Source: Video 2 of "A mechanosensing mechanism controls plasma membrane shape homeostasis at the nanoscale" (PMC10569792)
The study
The authors grow fibroblasts on a fibronectin-coated elastic PDMS membrane, stretch it equally in all directions by 5%, release it (which compresses the cells), and examine how the plasma membrane and associated proteins behave by live fluorescence and electron microscopy.

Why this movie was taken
To follow actin together with the plasma membrane in one living normal human dermal fibroblast (NHDF) before, during and after stretch. The cell expresses mCherry-membrane (mCh-memb; mCherry on a palmitoylated neuromodulin sequence that targets it to the plasma membrane) and Actin Chromobody-GFP (ACG; a GFP-tagged nanobody that binds actin). Rows: top, mCh-memb in grey; middle, ACG in grey; bottom, merge with membrane magenta and actin green. Left column, whole cell; right column, magnification of the red box. Widefield imaging, 60x water-dipping objective, a frame every 3 s; stretch lasts 3 min and release is followed for 3 min. Printed labels give the stage (e.g. Relaxed, Release) and the clock runs from 00:00 to 09:00 min. A brief refocusing is needed after release. Scale bar 20 µm.

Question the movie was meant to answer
Do the membrane and actin signals change when stretch is applied and released, and if so where, and how do the two compare in time?

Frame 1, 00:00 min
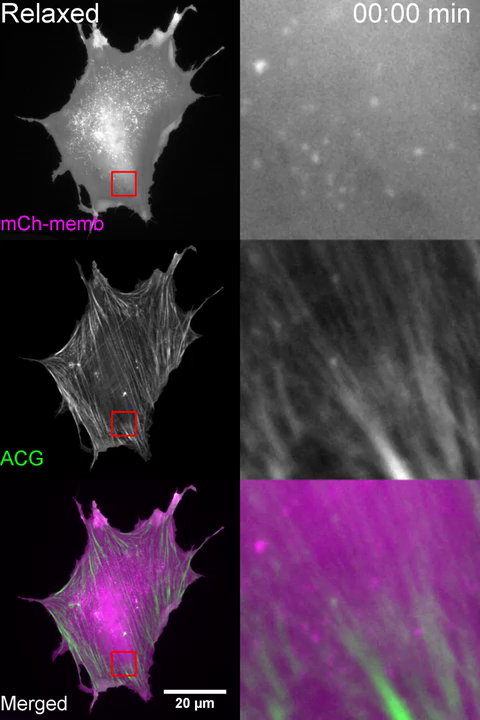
This fibroblast carries its own tension: actin bundles contracted by myosin (known from other work, not labelled here) pull through adhesions on the fibronectin-coated membrane, while the plasma membrane lies over a thin actin cortex. Lipid bilayers tolerate only a few percent of area strain before rupturing, so a 5% equibiaxial stretch should force the cell to draw on spare membrane, in folds, caveolae or vesicles. Release then leaves the cell with surplus area to store or remove, and actin may help shape or retrieve it.

At rest, the cell is well spread and anchored, with concave edges strung between pointed corners and retraction-fibre-like extensions. Actin Chromobody resolves long stress fibres along the cell body and arcs along its margins; in the magnified region a thick bundle brightens toward the cell edge, probably near an adhesion. Between the fibres, actin is diffuse, with only a few faint spots. The mCh-memb signal there is nearly even, as expected of a smooth membrane, apart from scattered puncta. Many more puncta crowd the cell centre, probably endosomes and Golgi-derived vesicles carrying the palmitoylated probe, although widefield light also brightens this thicker region. These few existing spots are the baseline against which any stretch- or release-induced structures must be judged.

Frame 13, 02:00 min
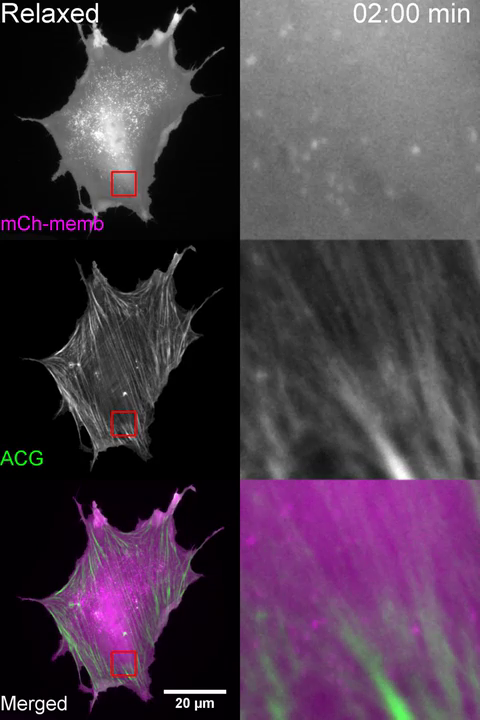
The resting fibroblast holds a mechanical steady state: myosin pull and adhesion to the fibronectin appear balanced, since over two minutes its outline, pointed corners and stress fibres barely change and the thick bundle in the magnified region stays in place. This does not mean that its parts are static; stress fibres in other cells keep exchanging actin while holding their shape.

Small-scale turnover does show. The brightest mCh-memb punctum in the magnified region becomes an irregular, dimmer pair or cluster by 01:00 and only a fainter spot remains by 02:00, probably a mobile endosome or vesicle cluster dispersing or leaving focus. A nearby group of fainter puncta largely keeps its arrangement, perhaps because those structures are tethered or sit at the surface. One faint actin spot beside the thick bundle is lost while another appears farther to its side, with no clear matching membrane change. Without stretch, then, isolated spots come and go, but no widespread membrane or actin response arises.

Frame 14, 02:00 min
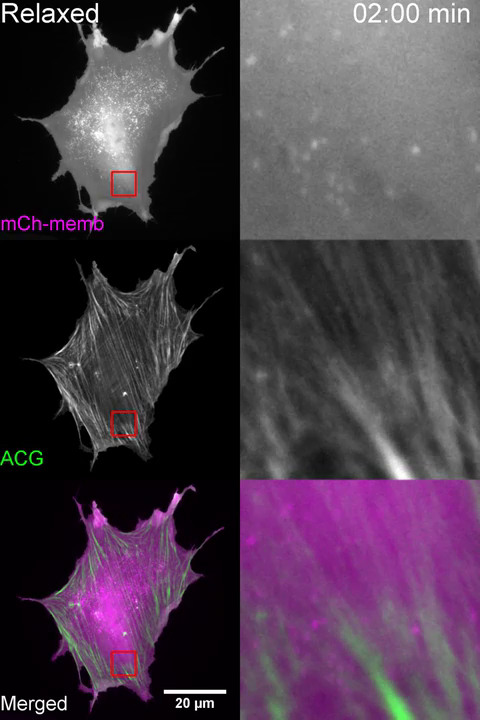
The fibroblast shows no change here: both frames carry the same 02:00 clock reading, and its membrane puncta, stress fibres and outline match. No measurable time has passed, so this says nothing new about turnover and only fixes the relaxed state before stretch.

That state does show how the two systems relate at rest. In the magnified region, the small mCh-memb puncta lack obvious matching Actin Chromobody spots, and the faint actin spot at the region's edge, away from the thick bundle, lacks a clear membrane counterpart. Most resting puncta are therefore probably vesicles or small membrane structures without a dense actin coat, although widefield blur and the diffuse actin background could hide a thin one. If membrane structures later gain actin at the same sites, that would stand out as recruitment against this largely unmatched baseline.

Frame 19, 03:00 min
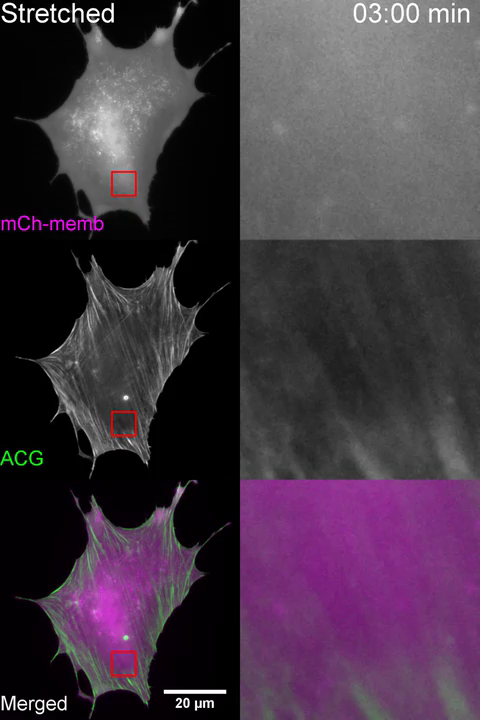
The fibroblast meets the stretch by pulling its membrane-rich margins taut. Its actin bundles follow the substrate, extending about 5% along each axis, or roughly 11% in area, yet the cell's outline gains only 1-2%. The difference lies at the rim: bright mCh-memb folds and thin veils lay beyond the actin arcs and around the corners at rest, and now they are largely gone, leaving smooth concave edges close to the actin. These were probably ruffles serving as spare membrane; other fibroblasts given 6% linear strain also flatten their ruffles to supply area (PMC4490354). Smaller reserves such as caveolae may open too, but are not resolved. The corners stay attached and the stress fibres continuous, so adhesions and actin bear the strain without visible failure.

In the magnified region mCh-memb becomes nearly even and most resting puncta are missing, but the fibres there blur as well, so defocus could hide puncta and the dim fibres are weak evidence for actin disassembly. Defocus would smear the rim folds rather than bring the edge in against the actin arcs. Neither marker shows new widespread spots, so stretch has not visibly triggered actin recruitment to membrane puncta.

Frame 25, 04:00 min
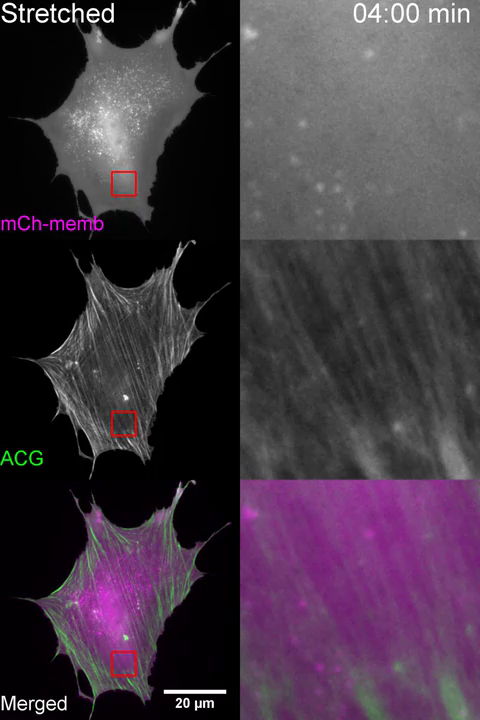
The fibroblast holds its stretched shape with its membrane reserve still drawn in: the concave edges stay smooth and close to the actin arcs, without most of the bright folds of the resting rim. Focus is good again here, so the loss of those folds at the rim is a real response to stretch. The anchored tips hold position and the stress fibres stay continuous, with no sign of adhesions slipping or of actin being dismantled.

Within the magnified region, mCh-memb puncta are visible again, several of them clustered toward the cell edge, at numbers only a little below rest. Their near absence at 03:00 was therefore mostly defocus, and small folds or caveolae unfolding here would be below widefield resolution.

Actin Chromobody shows a distinct spot between the thick bundles without an obvious mCh-memb partner, which resembles resting turnover. The bright actin body deeper in the cell is different: it now covers about twice its resting area. It could be actin assembling on an internal structure under load, though it is a single body. Sustained stretch thus changes the margin and perhaps this body, without a widespread, matched punctate response.

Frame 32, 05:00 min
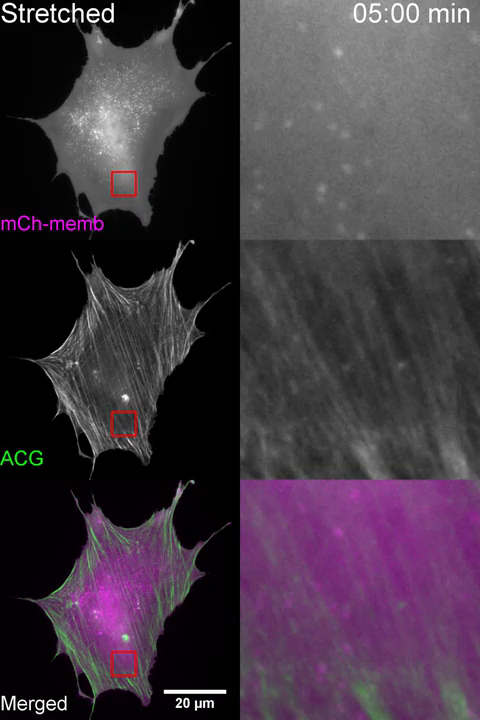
The fibroblast keeps carrying the load late in the stretch. Its smooth outline and anchored tips are unchanged, and the thick bundles still end in the same places near the cell edge, so neither adhesions nor stress fibres are visibly yielding. The bundles look slightly dimmer while a finer actin texture shows between them near the edge, which could be modest remodelling or a small focus shift.

The bright actin body deeper in the cell goes on growing, to about 5 µm², nearly twice its size a minute earlier and more than three times its resting area. Steady growth through the stretch fits actin accumulating around one site, with no comparable rise in mCh-memb there; a link to load is a guess without an unstretched control.

Small structures keep turning over. The distinct Actin Chromobody spot between the bundles has gone, and a weaker one lies about 2 µm deeper in the cell; a minute's gap cannot tell movement from disassembly and new assembly. It has no obvious mCh-memb partner. Several mCh-memb puncta have vanished or shifted, while a few near the edge persist, as expected of mobile vesicles and tethered structures. Away from the rim and this body, stretch still yields only sparse, unmatched changes.

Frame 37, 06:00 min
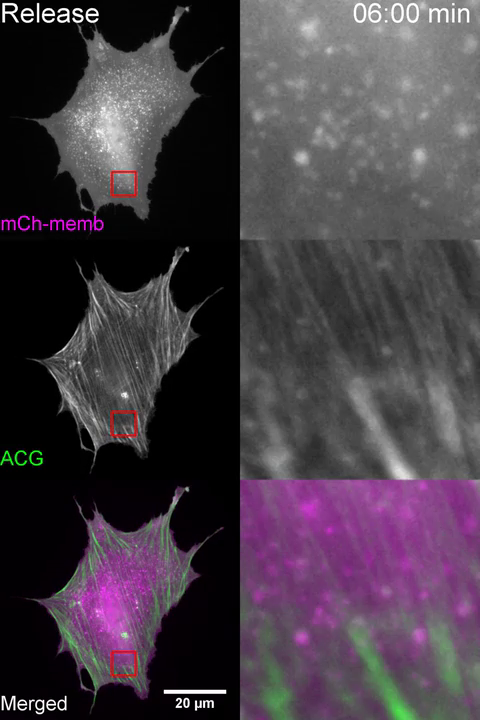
The released fibroblast now has too much membrane for its footprint, and its plasma membrane appears to fold the excess into many small structures. Its anchored tips have moved back with the substrate and the outline encloses about 9% less area than under stretch. In the magnified region, about 20 clear mCh-memb puncta become about 60, some large and bright, and more dot the cell outside its vesicle-rich centre. Other fibroblasts store released area the same way, in reservoirs 0.5-1 µm wide (PMC4490354). Spot-like storage suggests local budding, probably because adhesion and friction with the substrate prevent the surface from sliding to the edge. A focus change could reveal some puncta, but hardly explains such a rise while actin fibres remain visible. One concave margin near the magnified region has also become serrated.

Actin responds more weakly: stress fibres stay straight, without obvious buckling, probably because myosin or residual prestress takes up slack. The thick bundles mostly moved into the box with the recoil. A compact Actin Chromobody spot beyond the bundles' inner ends sits on a small mCh-memb punctum, and fainter ones mark a few others. Overall, actin is no commoner at puncta than chance would give, so membrane deformation probably precedes actin recruitment at most sites.

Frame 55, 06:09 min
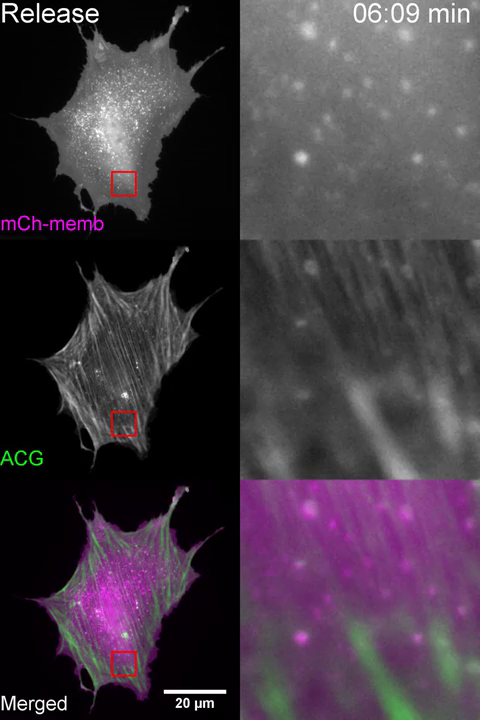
The fibroblast gathers actin at some of its excess-membrane structures within seconds, and at the same time begins to spread surplus membrane beyond its edge. The largest mCh-memb punctum toward the cell centre was already present at 06:00 with little actin, and gains a rounded Actin Chromobody spot by 06:06; another nearby follows by 06:03-06:06. The bright punctum near the thick bundles has a clear actin partner from 06:03, as does one between the bundle ends, while the small punctum that carried actin at 06:00 is already losing it. By 06:09 nearly half of the remaining clear puncta carry actin, well above chance. This order fits bent membrane recruiting actin, perhaps by local polymerization, though not in step at every site.

Meanwhile many small puncta fade. The fibres blur as this happens, so a focal shift may hide some puncta and reveal actin at higher ones; part of the loss and delay remains provisional.

Around much of the perimeter a thin mCh-memb fringe advances by up to nearly 1 µm past the actin arcs, adding about 3% to the cell's footprint since 06:00, with only faint actin inside it. The anchored tips stay put. Lower membrane tension or new protrusion could drive this spreading, which would take up part of the surplus.

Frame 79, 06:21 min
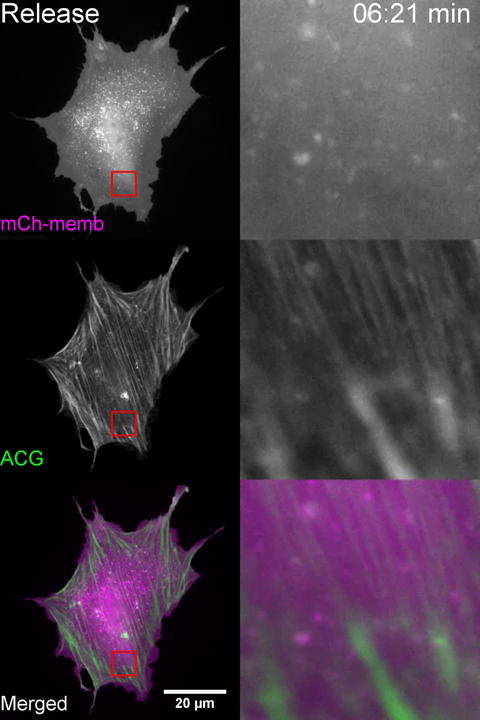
The fibroblast is clearing its surplus-membrane structures while its margin keeps spreading. Stress fibres sharpen again by 06:15, so focus has moved back toward the adhesive side, yet the dozens of mCh-memb puncta seen at 06:00 do not return and the large ones go on dimming. The loss I left provisional therefore now looks largely real. The actin at the largest punctum toward the cell centre also survives the refocusing, so its arrival was more than a focal effect.

Actin matching is most common around 06:09-06:12, at nearly half of the clear puncta, and falls back to about chance by 06:18-06:21. Of the two large puncta toward the cell centre, one persists dimmer in both markers and the other is nearly lost. The bright punctum near the thick bundles dims and becomes irregular, with a weakening actin spot still beside it. This fits joint disassembly.

A compact actin spot flares beside a thick bundle around 06:12-06:15 and is gone by 06:21, with no obvious membrane partner.

The mCh-memb fringe has become scalloped and up to about 1.3 µm wide in places, so the cell has regained roughly half of the area lost at release. Its actin remains thin, so membrane still leads actin at the edge.

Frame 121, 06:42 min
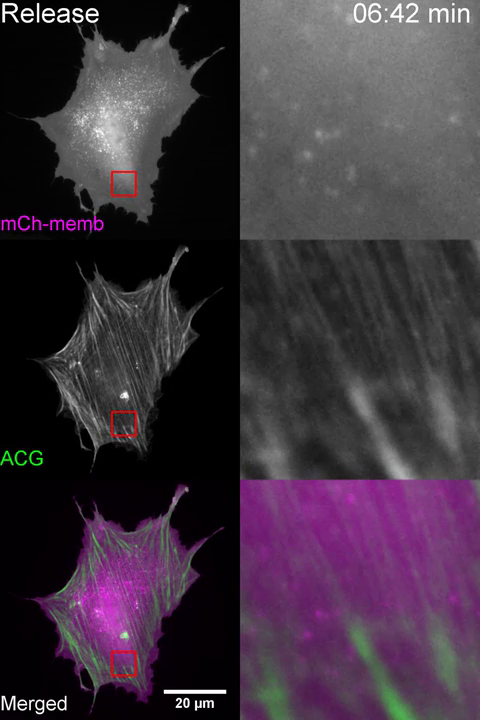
The fibroblast keeps resolving its surplus-membrane structures, and the actin at them goes too. The large mCh-memb punctum toward the cell centre, the clearest actin-matched one, holds until about 06:27, falls to half by about 06:36 and is only a trace by 06:42; its Actin Chromobody spot fades over the same seconds. The stress fibres stay resolved through this, so joint disassembly is more likely than refocusing, although inward movement remains possible. Fading without sideways travel fits a bud flattening back into the surface, perhaps helped by its actin, but cannot exclude internalization.

The bright punctum near the thick bundles follows another course: its actin fades into the background by about 06:40 while a smaller membrane remnant remains, so actin can leave before membrane does. Several small puncta persist nearby, resembling the resting population. The compact actin spot at a bundle's inner end disappears while the bundle remains, suggesting local turnover.

At the margin, spreading slows as the footprint comes within 1% of its resting size. The membrane fringe is nearly complete while the faint actin within it is still rising, as expected if actin assembles into newly spread membrane more slowly than the membrane arrives. The anchored tips hold.

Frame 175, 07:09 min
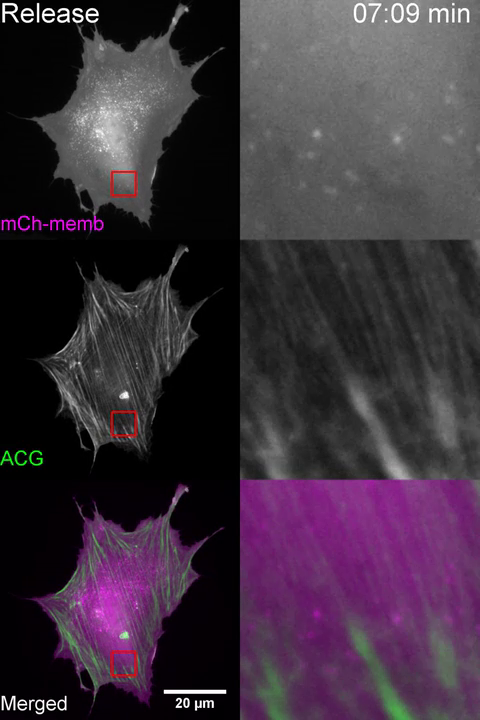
The fibroblast has returned to near-resting membrane behaviour about a minute after release: no new wave of large mCh-memb puncta forms, and the sites that had gathered actin are empty by about 06:51. Its footprint has regained nearly all of the area lost relative to rest, reaching its resting size by about 07:00, while the anchored tips hold. Spreading of the thin margin has therefore accommodated part of the surplus; the rest was probably flattened back, internalized or stored in folds too small for widefield to resolve. From about 06:54 a bright line in both markers forms along the side margin near the magnified region, probably a ruffle or folded edge.

The remaining puncta appear to be of two kinds. Several near the thick bundles hold their places, one staying bright and compact while a neighbour fades, as expected of tethered surface structures. Another bright punctum, seen from about 07:00, shifts by roughly 0.9 µm by 07:09, more like a mobile vesicle, although frame gaps leave its identity uncertain. Neither has a clear Actin Chromobody partner.

The stress fibres remain straight and continuous; a side bundle's strands sharpen and blur repeatedly, more likely small focus shifts than remodelling.

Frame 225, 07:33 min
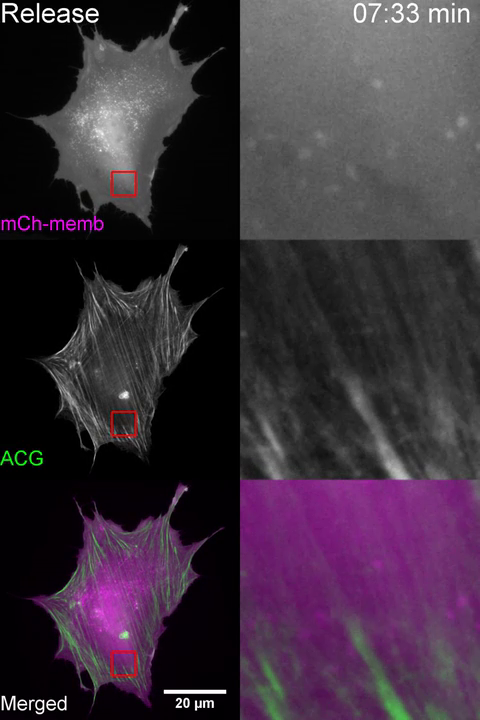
The fibroblast is now about a minute and a half past recoil and stays in its recovered state. Its footprint is steady and the fringe that spread after release persists, while Actin Chromobody in it keeps rising slowly, so the thin margin appears to be consolidating as an actin-supported veil rather than withdrawing. The bright line on the side margin remains but dims. The actin body deeper in the cell is still near its largest, almost 7 µm².

In the magnified region no large mCh-memb puncta form, and the few present lack clear Actin Chromobody partners. The tethered-looking punctum near the thick bundles holds its place, dimming by about 07:18 and remaining as a weaker spot. A partly flattened surface fold or a slight focus change could explain this. The other bright punctum jumps about 0.5 µm by 07:12, drifts little until 07:21, then can no longer be followed with confidence. This stop-and-go behaviour supports the vesicle reading, since vesicles in other cells alternate between runs on microtubules and pauses.

The side bundle resolves into thin strands from 07:15 while finer fibres deeper in the cell lose contrast, more consistent with a focal shift than with new actin assembly. The thick bundle holds, so tension appears intact.

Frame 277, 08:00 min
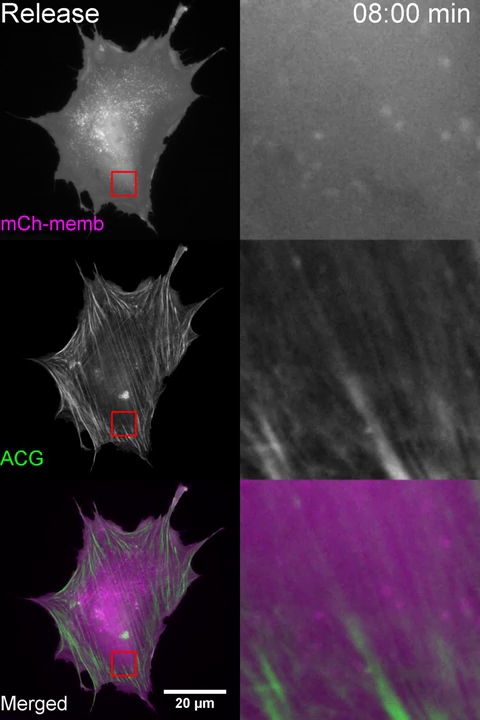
The fibroblast remains in its recovered state two minutes after recoil, with scattered vesicle-like traffic and small actin spots but no second wave of surplus-membrane structures. In the magnified region, a pair of mCh-memb puncta to the side of the thick bundle nearly holds its place, as tethered surface structures would. The punctum deeper in the cell stays put until 07:42; at 07:45 it is gone and one lies about 0.8 µm away, probably the same vesicle after a short run. From 07:54 a second punctum lies beside it, and the two stay a close pair at 08:00. Another punctum appears around 07:51 and travels about 1 µm by 08:00, probably also a vesicle.

Actin Chromobody shows a small spot on the cell-centre side, clear by 08:00, and a tiny knob on the thick bundle at 08:00. Neither has a clear membrane partner, so local actin turnover is likelier than renewed recruitment to bent membrane; the knob is seen only once. The actin body deeper in the cell begins to dim and shrink, to about 5.5 µm². The post-release fringe keeps its area and the thick bundles hold, suggesting that adhesion and tension persist.

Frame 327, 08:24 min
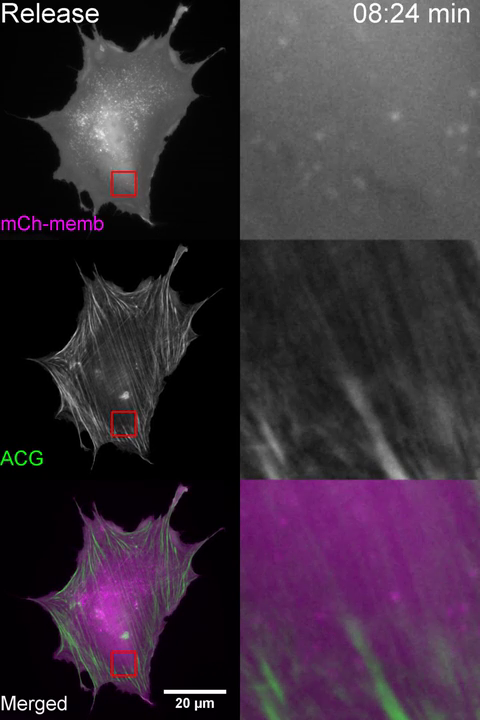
The fibroblast stays in its recovered state, and the clearest local change is probably vesicle traffic: the close mCh-memb pair seen at 08:00 draws together into one elongated spot at 08:03 and is a single brighter punctum by 08:06, which stays nearly in place through 08:24. Two endosomes docking or fusing would explain this, since endosomes in other cells do so readily, but overlap below widefield resolution looks the same. No Actin Chromobody spot marks the site, so visible actin recruitment does not accompany it.

Actin turns over separately. The spot on the cell-centre side fades by 08:12, consistent with a brief actin assembly. A weak mCh-memb punctum appears within roughly 1 µm by 08:15, but this is too loose a match to call an actin-coated membrane structure. The thick bundle's knob also persists faintly at 08:03, so it was not a single-frame feature, but it is gone by 08:06. The actin body deeper in the cell keeps shrinking, to about two thirds of its largest area, without a matching drop in the stress fibres, so it is probably being disassembled. Bundles and the spread margin hold, suggesting preserved tension.

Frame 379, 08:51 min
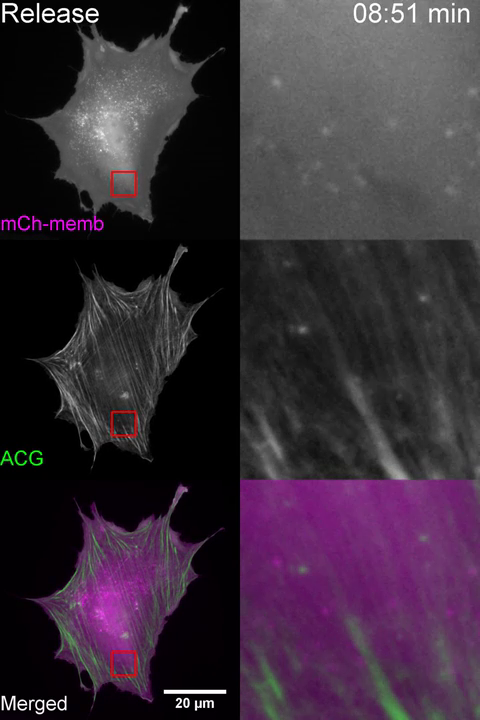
The fibroblast is assembling actin at a few isolated sites almost three minutes after recoil, more probably as local turnover than as a late response to surplus membrane. One Actin Chromobody spot emerges faintly around 08:36 beyond the thick bundle's inner end, brightens in place through 08:48, and gains a small side extension by 08:51. A second spot is visible by 08:48 and brighter at 08:51, when a fainter one also shows. Growth over about 15 s without travel suggests local polymerization, perhaps branched actin at an endocytic or vesicle site, though a slight focus shift could contribute.

An mCh-memb punctum brightens over the same period, but stays roughly 0.6–0.9 µm from the first actin spot. The two might be related, but this is not actin coating that membrane structure. The possibly fused punctum present since 08:06 holds its place, then fades after about 08:36 without visible actin. While these spots grow, the large actin body deeper in the cell goes on disassembling, to about a third of its peak area, so actin is not simply brightening overall. The bundles and margin persist.

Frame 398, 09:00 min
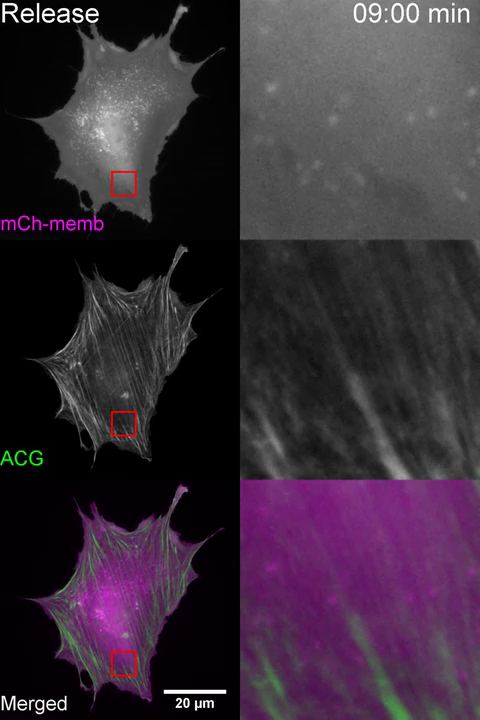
The fibroblast takes down its last isolated actin assemblies while the membrane puncta persist, so the two are separate here. The Actin Chromobody spot that had grown since about 08:36 dims sharply by 08:54 and is gone by 08:57, a lifetime of roughly 20 s that fits brief polymerization followed by disassembly. The second spot remains faintly at 08:54, then goes too. Because the separate spots fade almost together, a small focus shift could contribute, although the thick bundle stays resolved. The actin body deeper in the cell is back to its resting area of about 1.5 µm².

The neighbouring mCh-memb punctum survives its actin neighbour, drifting only about 0.3 µm. Others shift slightly, probably as vesicles, while a cluster beside the bundle holds still.

Three minutes after recoil, the cell is near its resting state, with stress fibres intact and its footprint within 1% of rest. The margin that spread after release is still there, now with more actin in it, and brighter membrane folds line parts of the concave edge again. The clearest responses to release were the membrane burst, with actin reaching many of the larger puncta seconds later and both largely cleared in about 45 s, and the spreading of the edge.

